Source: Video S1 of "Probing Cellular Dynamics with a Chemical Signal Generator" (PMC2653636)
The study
The authors build a microfluidic device in which two streams flow side by side in a 500 µm wide channel. Feedback control of the inlet pressures moves the boundary between the streams sideways, so that living cells attached in the channel can be exposed to a chemical that varies in time and position.

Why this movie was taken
It is a demonstration of the device on living NIH 3T3 mouse fibroblasts loaded with Fluo-4 AM, a calcium indicator (green, brighter when cytosolic calcium rises). One stream is low-calcium Ringer's solution (1 µM calcium); the other is the same solution plus 1 µM ionomycin, a calcium ionophore. The boundary is moved in short pulses that reach gradually further across the channel width. Single panel, widefield fluorescence, 63× oil objective; display range adjusted from 0–255 to 0–85. The paper gives about 1 s between images for its recordings; the interval is not stated specifically for this movie. The first and last frames show no clock or scale bar.

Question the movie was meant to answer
Does the calcium signal of each cell change during the recording, and if so when, in which cells, and how does it evolve over time?

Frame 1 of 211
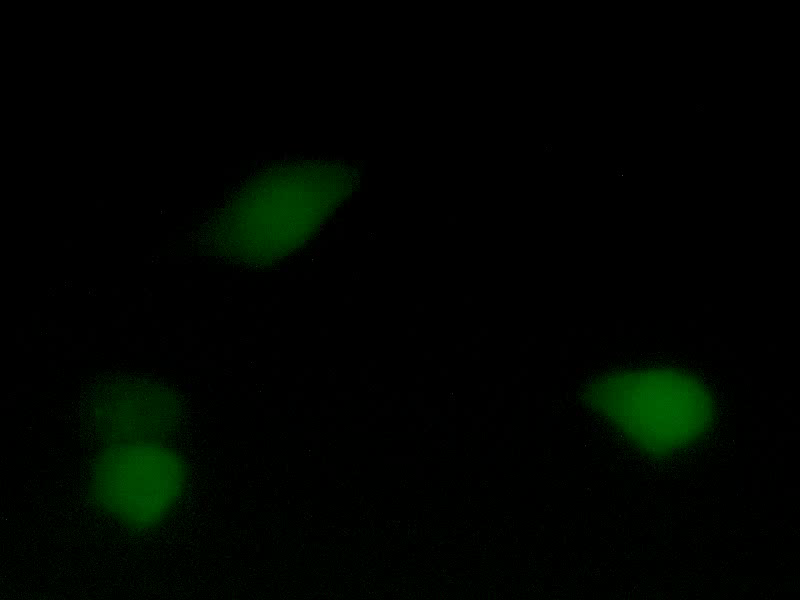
These fibroblasts appear to be at or near resting calcium, with no sign yet that ionomycin has reached any of them. Fibroblasts typically hold free cytosolic calcium near 100 nM: plasma-membrane pumps expel it, and SERCA pumps load it into the endoplasmic reticulum. Fluo-4, trapped in the cytosol once esterases cleave its AM groups, brightens as it binds calcium. Ionomycin bypasses channels and receptors by carrying calcium across membranes, and in NIH 3T3 cells it raises cytosolic calcium even in calcium-free solution by emptying internal stores, chiefly the ER (PMC5983841). Because the bath here contains only 1 µM calcium, much of any rise would probably come from the ER, with some entry from outside. The moving stream boundary will test whether each cell responds when the ionophore reaches it, and whether its pumps can restore the baseline between pulses.

Four cells are visible: a spindle-shaped cell, an isolated teardrop-shaped cell, and a touching or overlapping pair with one bright and one very faint member. All glow dimly even with the display range stretched, which fits low calcium. The spindle-shaped cell is already brightest over its middle, probably because it is thickest there. The differences between cells need not mean different calcium levels, since single-wavelength Fluo-4 signal also depends on dye loading, cell thickness and focus. Each cell therefore has to be compared with its own starting signal.

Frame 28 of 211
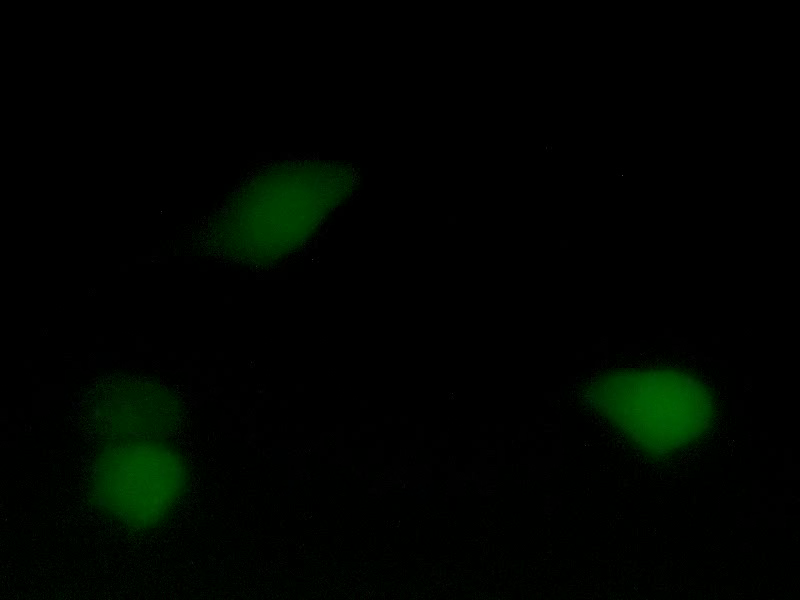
All four fibroblasts hold their calcium steady over this interval: each keeps close to its own starting Fluo-4 signal, with no spike, wave or sustained rise. If anything, every cell dims by about 2–6%, mostly in the first ten frames, which looks more like slight bleaching or recording settling than a calcium change. Leak into the cytosol and removal by the pumps therefore appear balanced, and none of these cells shows spontaneous calcium oscillations on this timescale.

The stable signal also argues against rapid dye loss, and gives each cell a usable baseline for later comparison. Most likely the ionomycin stream has not yet reached this part of the channel, since the early pulses are the shortest in reach. The boundary itself is invisible here, however, so a brief exposure too weak to raise calcium detectably cannot be excluded.

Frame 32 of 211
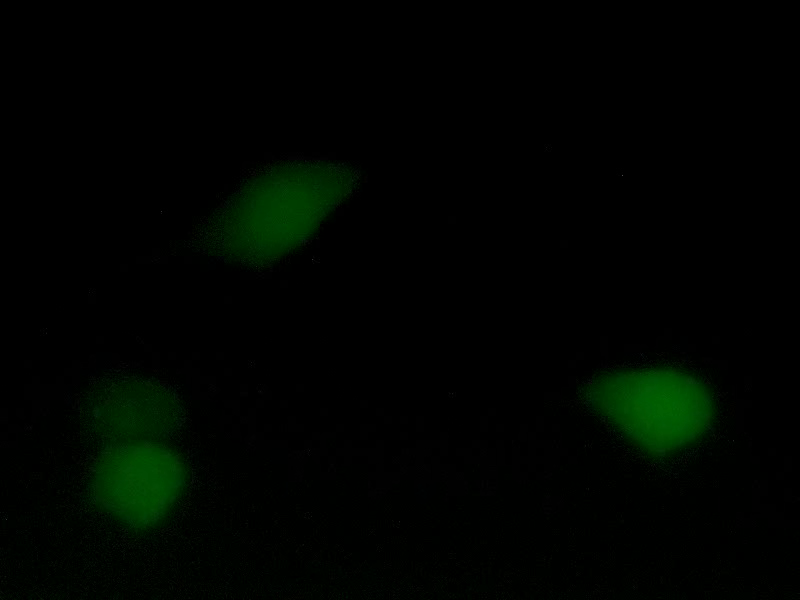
All four fibroblasts remain at their resting calcium level over these four frames: each Fluo-4 signal, including that of the very faint cell in the pair, stays within its frame-to-frame flicker of about 1%, and no cell brightens at one edge first, as might be expected if the ionophore stream were just reaching it.

If images are about 1 s apart, this covers only around 4 s. That is long enough to catch a fast release from the ER, but too short to exclude a slow rise as ionomycin builds up in the membranes. The cells have probably still not met an effective dose.

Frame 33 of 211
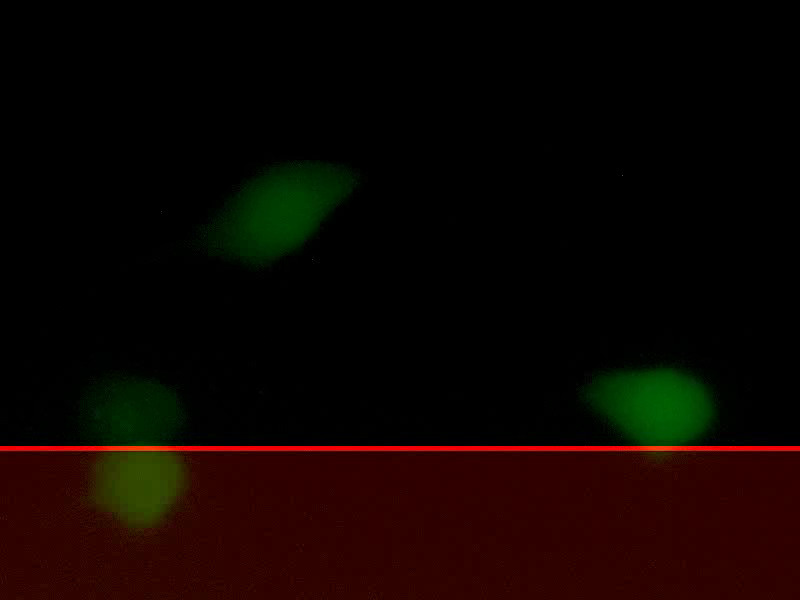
The pair's bright fibroblast is probably now meeting ionomycin, but its calcium has not yet visibly risen. A drawn overlay appears, most likely marking the ionophore stream: it covers this cell almost entirely and only the lower corner of the teardrop-shaped cell, leaving that cell's body and tapered end outside. The faint partner lies mostly outside and the spindle-shaped cell wholly outside. The bright cell's altered appearance comes from the tint added over it, so it cannot be read as a Fluo-4 change; the uncovered part of the teardrop-shaped cell is no brighter than before.

A lag is expected, because ionomycin must partition into the plasma membrane and probably reach the ER before it can release much stored calcium. The real edge is also likely blurred by diffusion, so cells just outside may receive a weaker dose. The spindle-shaped cell, unchanged from the previous frame, serves as an unexposed comparison.

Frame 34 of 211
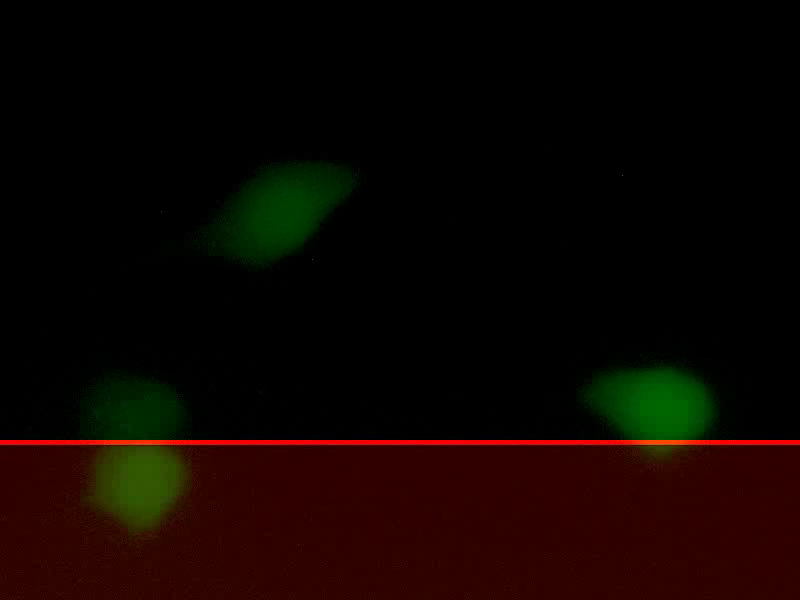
Three of the four fibroblasts are now raising their calcium, one frame after the marked stream appeared. The pair's bright cell gains about 18% in Fluo-4 signal across its whole body, and because the same tint covers it in both frames, the overlay does not explain the difference. The uncovered body of the teardrop-shaped cell gains about 9%, well beyond its flicker of about 1%, although the stream covers only its nearest corner. This fits ionomycin entering the membranes and beginning to leak calcium, probably mostly from the ER, faster than SERCA and plasma-membrane pumps can remove it.

The faint partner gains about 15%, and its far side gains as much in proportion as the rest, so glow from its neighbour is unlikely to be the whole explanation. Both mostly uncovered cells lie right beside the drawn edge, where diffusion would blur the stream. The spindle-shaped cell, much farther from the stream, holds its baseline, which argues against a general change in illumination.

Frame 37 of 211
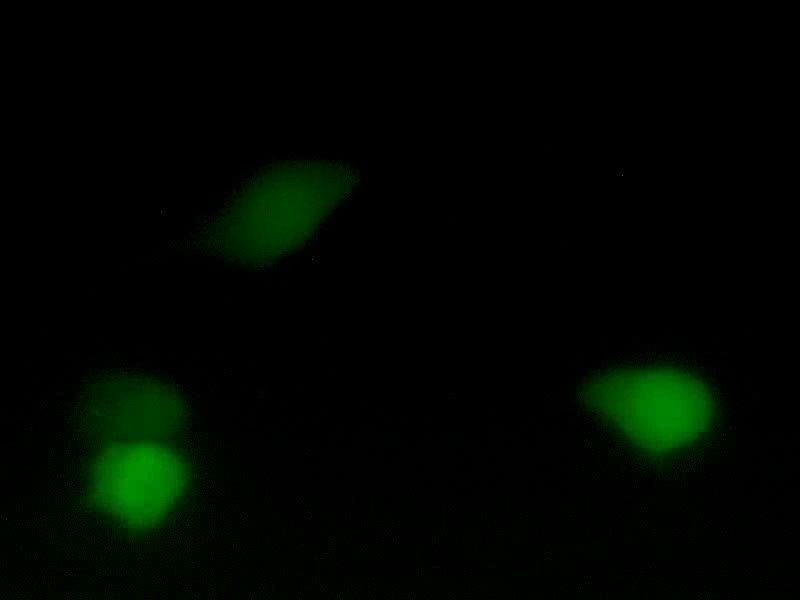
Three fibroblasts have now strongly raised their cytosolic calcium, most in the cell that the stream covered. The pair's bright cell climbs step by step under the same tint and, once the overlay disappears, shows nearly twice its resting Fluo-4 signal. Ionomycin is probably leaking calcium from the ER, with some entry from the bath, faster than the pumps can clear it.

The teardrop-shaped cell rises by nearly half, body and tapered end together, although the marked stream touched only one corner. Either calcium or ionophore entering there spread through the cell, or diffusion carried ionomycin past the drawn edge. The faint partner rises by roughly three quarters, and its side away from its neighbour brightens just as strongly, far more than the halo the bright cell casts on empty ground at a similar distance. It therefore most likely has its own calcium rise, from ionophore past the edge or perhaps from calcium passing between touching cells. At this sampling no cell shows a travelling wave.

The spindle-shaped cell stays at baseline, so the rises are local. The overlay's loss probably means the stream has withdrawn; membrane-held ionomycin may outlast it, and no recovery is visible yet.

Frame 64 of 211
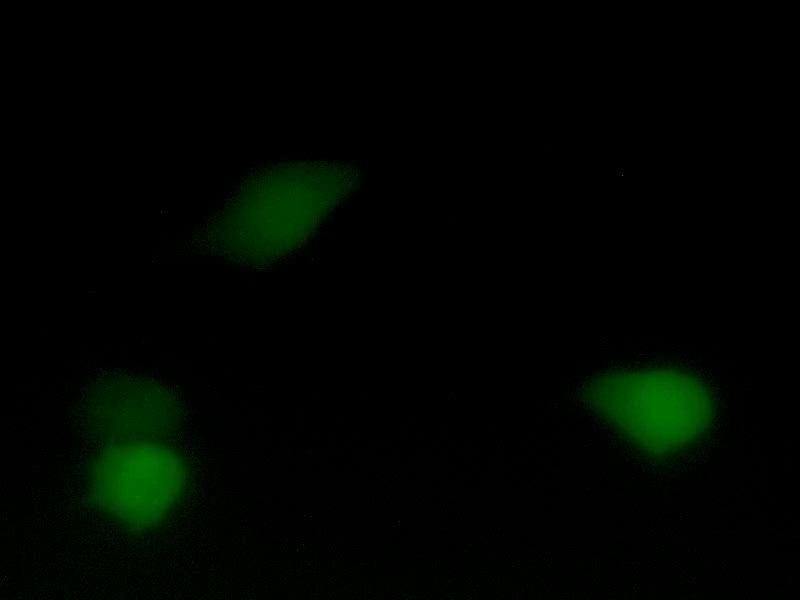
The pair's two fibroblasts and the teardrop-shaped cell are now bringing their calcium back down. All three finish rising within a frame or two, stay near their peak for a few frames, then lose Fluo-4 signal gradually across the whole cell, with no second spike and no stream overlay to mark a new pulse. By the end of the interval each has lost about 60–65% of its rise, with half gone some 20 frames after the peak, whereas the rise took only about five frames. This slow recovery suggests that the pumps now outpace a fading leak: ionomycin probably washes out of the membranes gradually while SERCA refills the ER and plasma-membrane pumps expel calcium.

The three cells fall at nearly the same pace although they rose by very different amounts, so something they share, such as the rate at which ionomycin leaves, may set the timing. The spindle-shaped cell dims by only a few percent, so general lamp dimming or bleaching is an unlikely cause, although dye loss confined to the exposed cells cannot be excluded. The fall is still under way, so full recovery is not yet shown.

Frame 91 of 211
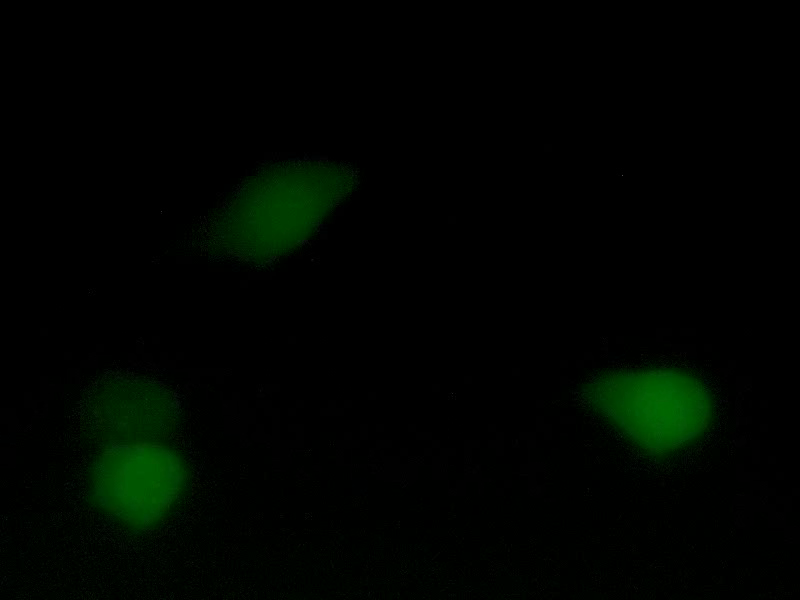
The three fibroblasts that responded keep clearing their calcium, and they do so at the same pace. The pair's bright cell loses the most Fluo-4 signal, but it had also risen the most; measured against its own rise, each cell has now recovered by about 83–87%. The teardrop-shaped cell ends slightly the brighter of the two main responders, as it was at rest. The fall slows toward the end of the interval, as expected when pump activity drops while cytosolic calcium approaches rest. No cell shows a new spike, and no stream overlay appears, so this still looks like recovery from a single pulse.

The drawn stream covered the bright cell far more fully than the others, yet the cells recover together. Coverage therefore seems to have set how high calcium rose but not how quickly it fell, which would fit a common rate of ionophore loss or similar pump capacity; these frames cannot separate the two. The bright cell remains about 17% above its starting signal and the teardrop-shaped cell about 6%. The spindle-shaped cell holds steady, again arguing against general bleaching.

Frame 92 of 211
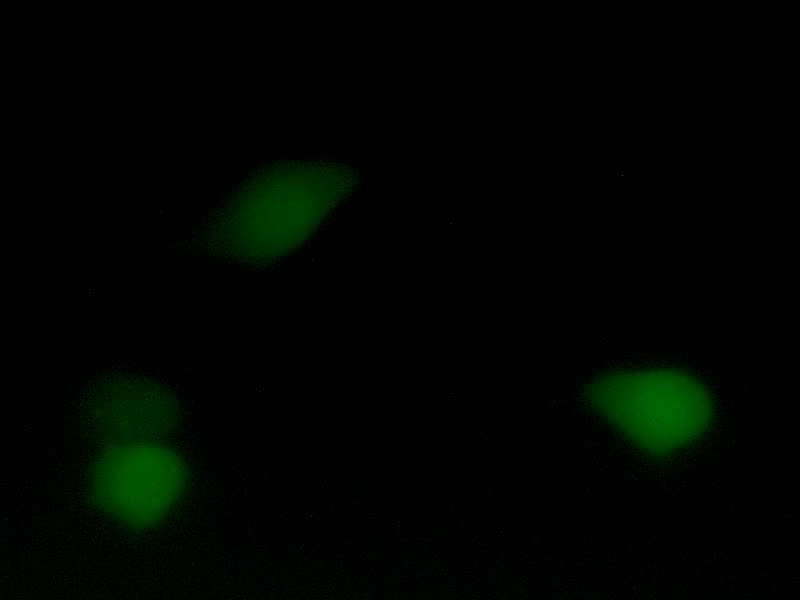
None of the four fibroblasts visibly changes its calcium over this single frame. The pair's bright cell and the teardrop-shaped cell keep almost the same Fluo-4 signal, with the teardrop-shaped cell still the brighter of the two. Any difference in the bright cell or its faint partner is no larger than frame-to-frame flicker. The spindle-shaped cell also stays at its baseline.

The steadiness fits the late, slow part of recovery, when pump-driven removal only slightly exceeds the remaining leak, so one step, probably about a second, is too short to show the decline. No cell begins a fresh rise and no stream overlay marks a new pulse. A pulse that had only just arrived could still be missed, however, because the earlier response took a few frames to become clear.

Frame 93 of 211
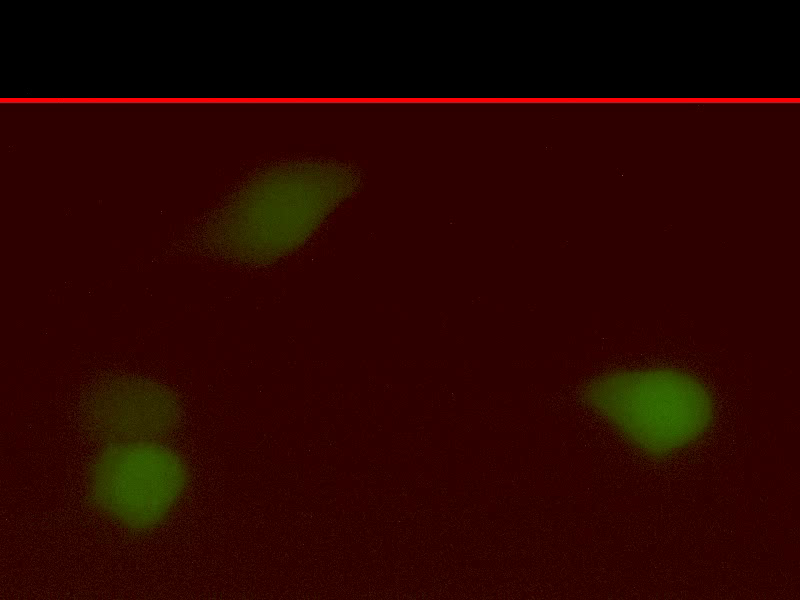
All four fibroblasts are probably now meeting ionomycin, but none has clearly raised its calcium yet. The stream overlay has returned and reaches much further than in the first pulse, covering all four cells with its edge beyond the spindle-shaped cell. Each cell's altered hue comes from the added tint; beneath it, each Fluo-4 signal is at most slightly higher than one frame ago, and the tint itself could account for most of that. That fits the first pulse, when the rise became clear one frame after the overlay appeared.

The spindle-shaped cell now meets the marked stream for the first time, so this pulse tests whether it stayed quiet earlier because of its position or because it responds poorly. It no longer serves as an unexposed comparison. The faint partner is also fully covered. The cells that responded before face a second dose with roughly a tenth to a sixth of their first rise still remaining, perhaps with partly refilled ER stores and some ionomycin still in their membranes, so their next responses may differ from their first.

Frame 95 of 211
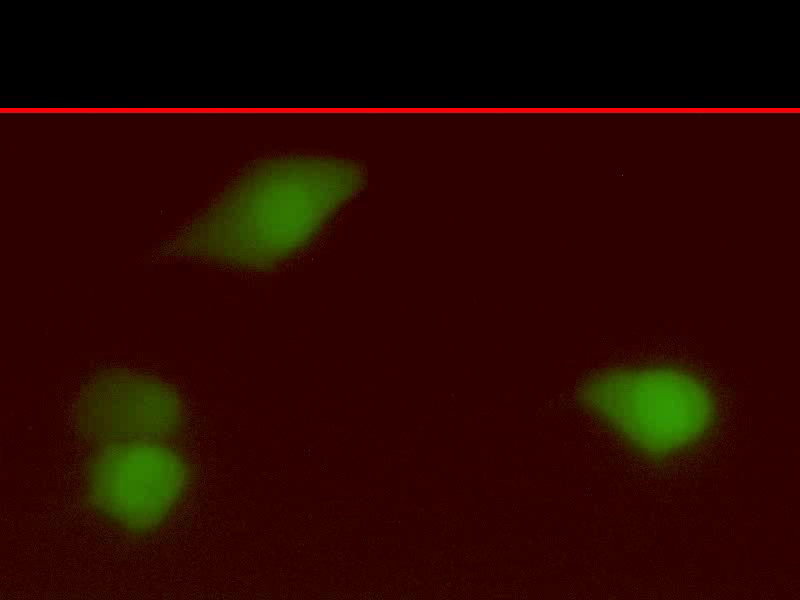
All four fibroblasts are now raising their cytosolic calcium, within two frames of the second ionomycin pulse. Each cell's Fluo-4 signal climbs in both steps under the same tint, so the overlay does not explain the gain. The spindle-shaped cell, quiet throughout the first pulse, roughly doubles its signal, and even its thin tail becomes clear. Its earlier silence therefore reflected its position outside the stream rather than an inability to respond.

The cells rise together: the rise is already clear in every cell at the first step, and none leads or lags by a whole frame. The faint partner keeps pace, brightening on its side away from its neighbour too, which supports a response of its own. The onset is as quick as in the first pulse, and the previously unexposed spindle-shaped cell is as quick as the others, so leftover ionomycin is not needed to speed it. The previously exposed cells' renewed rise suggests their ER still holds releasable calcium, although entry from the bath may contribute. The spindle-shaped cell's middle gains most in absolute signal, but its periphery gains at least as much in proportion and in step with it. That fits a thicker centre and gives no sign of a separate nuclear response.

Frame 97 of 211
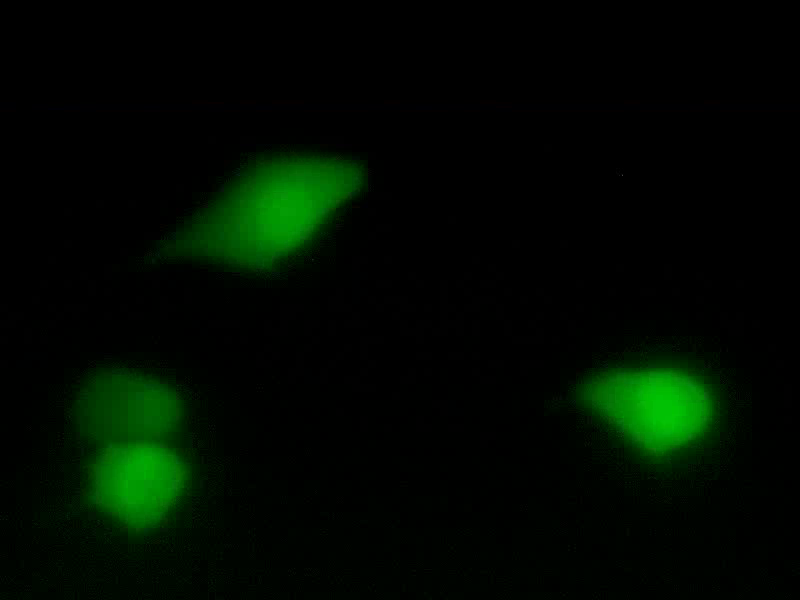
All four fibroblasts push their calcium still higher over both frames, including the one in which the marked stream disappears. Fluo-4 in each cell climbs by about 10–20% per step, the faint partner keeping pace with the others. Losing the tint cannot explain the last gain, because the tint slightly lifts the signal rather than hiding it. The steps are getting smaller, so the cells are approaching a peak.

The marked pulse lasted only four frames, yet no cell drops as it ends. As after the first pulse, ionomycin held in the membranes probably keeps calcium leaking faster than the pumps clear it. The faint partner now glows evenly across its body, out to the side away from its neighbour, which again supports its own response. Its lower signal may reflect less dye rather than less calcium. The spindle-shaped cell's rise spans body and tail without a resolvable wave, as expected if ionophore enters over its whole surface.

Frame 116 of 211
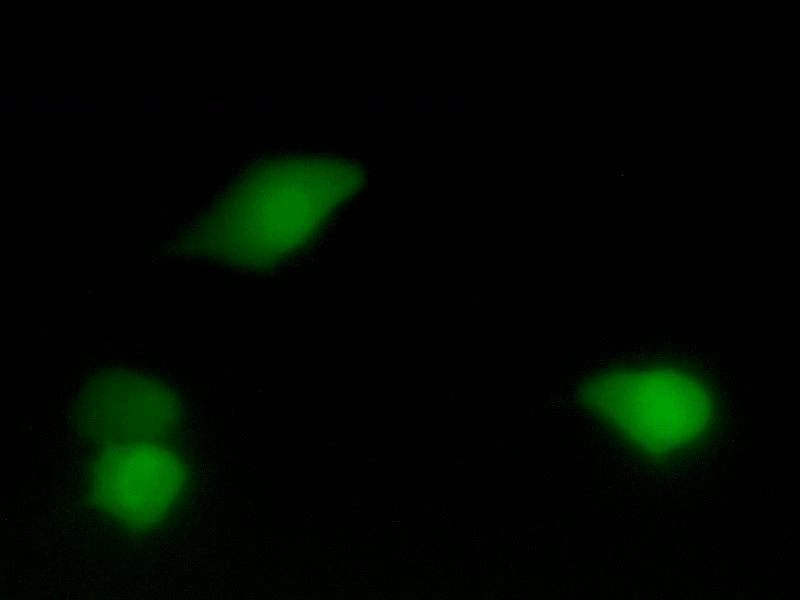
All four fibroblasts reach their calcium peak two or three frames after the marked stream has gone, and are now bringing it down. Compared with the first pulse, the pair's bright cell rises by about the same amount, but the teardrop-shaped cell and the faint partner rise about two and a half times as much. This fits their being fully covered this time, whereas the bright cell was covered in both pulses. Fluo-4 stays near its peak until about six frames into the interval, then fades smoothly across each cell, with no new spike or marked stream. This repeats the fast rise and slow fall of the first pulse, and fits pumps gradually overtaking a leak that weakens as ionomycin washes out.

The spindle-shaped cell's thin tail fades toward the background and the teardrop-shaped cell remains bright, but each of the four cells has lost about the same share of its own rise, close to 45%. The shared pace suggests a common limit, probably the loss of ionomycin from the membranes, rather than differences in pump strength. A first dose has not visibly prolonged recovery either, since the spindle-shaped cell, new to ionomycin, falls like the others. No unexposed comparison cell remains, but the spindle's long, steady earlier baseline makes bleaching an unlikely cause.

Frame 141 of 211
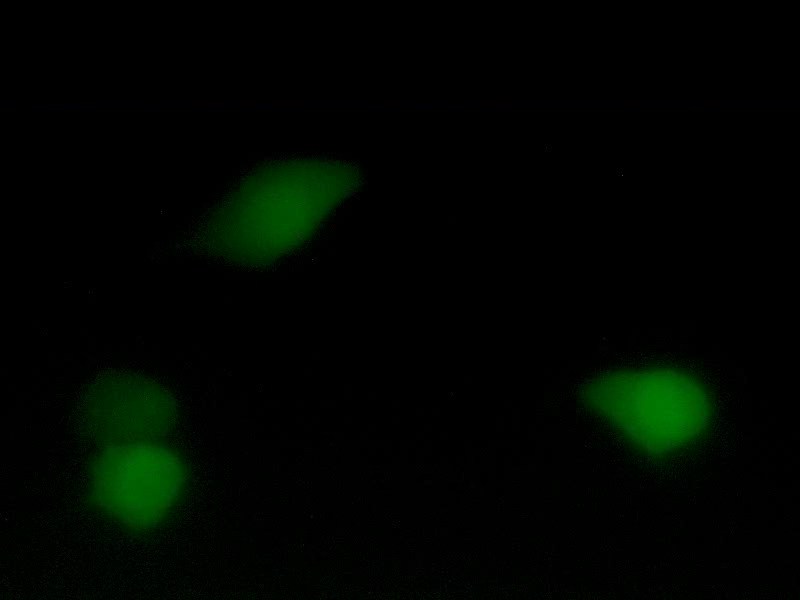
All four fibroblasts keep clearing calcium after the second pulse. Each loses Fluo-4 signal smoothly and without a fresh spike, and no stream overlay marks a third pulse. The decline is gradual and flattens toward the end, as expected if the ionomycin leak weakens and the pumps slow as calcium nears rest. Half of each rise is gone about 20 frames after the peak, much as after the first pulse, and by the end of the interval every cell has shed about 82–86% of its rise. The teardrop-shaped cell stays brightest because it started brightest, so its glow is not evidence of slower clearance.

The spindle-shaped cell's centre fades in step with the surrounding cytoplasm and stands out less from it. Its tail and the faint partner's rim sink into the background, which reflects dimming rather than retraction.

SERCA is probably recapturing some calcium, but plasma-membrane pumps export part of it into a calcium-poor bath, so ER refilling may be incomplete. Another pulse would test that.

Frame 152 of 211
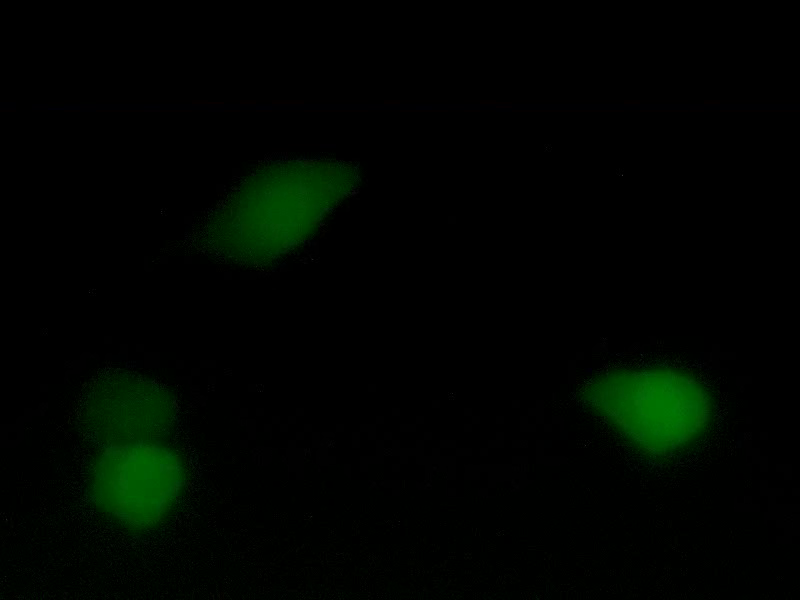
All four fibroblasts are in the slow tail of recovery from the second pulse, with pump-driven removal now only slightly ahead of the remaining calcium leak. Over these eleven frames every cell still loses a little Fluo-4 signal, about 8% in the pair's bright cell and the teardrop-shaped cell and about 12% in the dimmer spindle-shaped cell and faint partner. The absolute losses are nearly equal. The changes are small and gradual, with no cell rising again and no stream overlay marking a third pulse, so the flattening noted earlier continues.

About 90% or more of each rise has now been cleared, yet all four cells remain roughly a fifth to a quarter above their starting signal. Retained ionomycin may be holding calcium slightly raised, or the cells may simply need longer. The teardrop-shaped cell shows no plateau of its own.

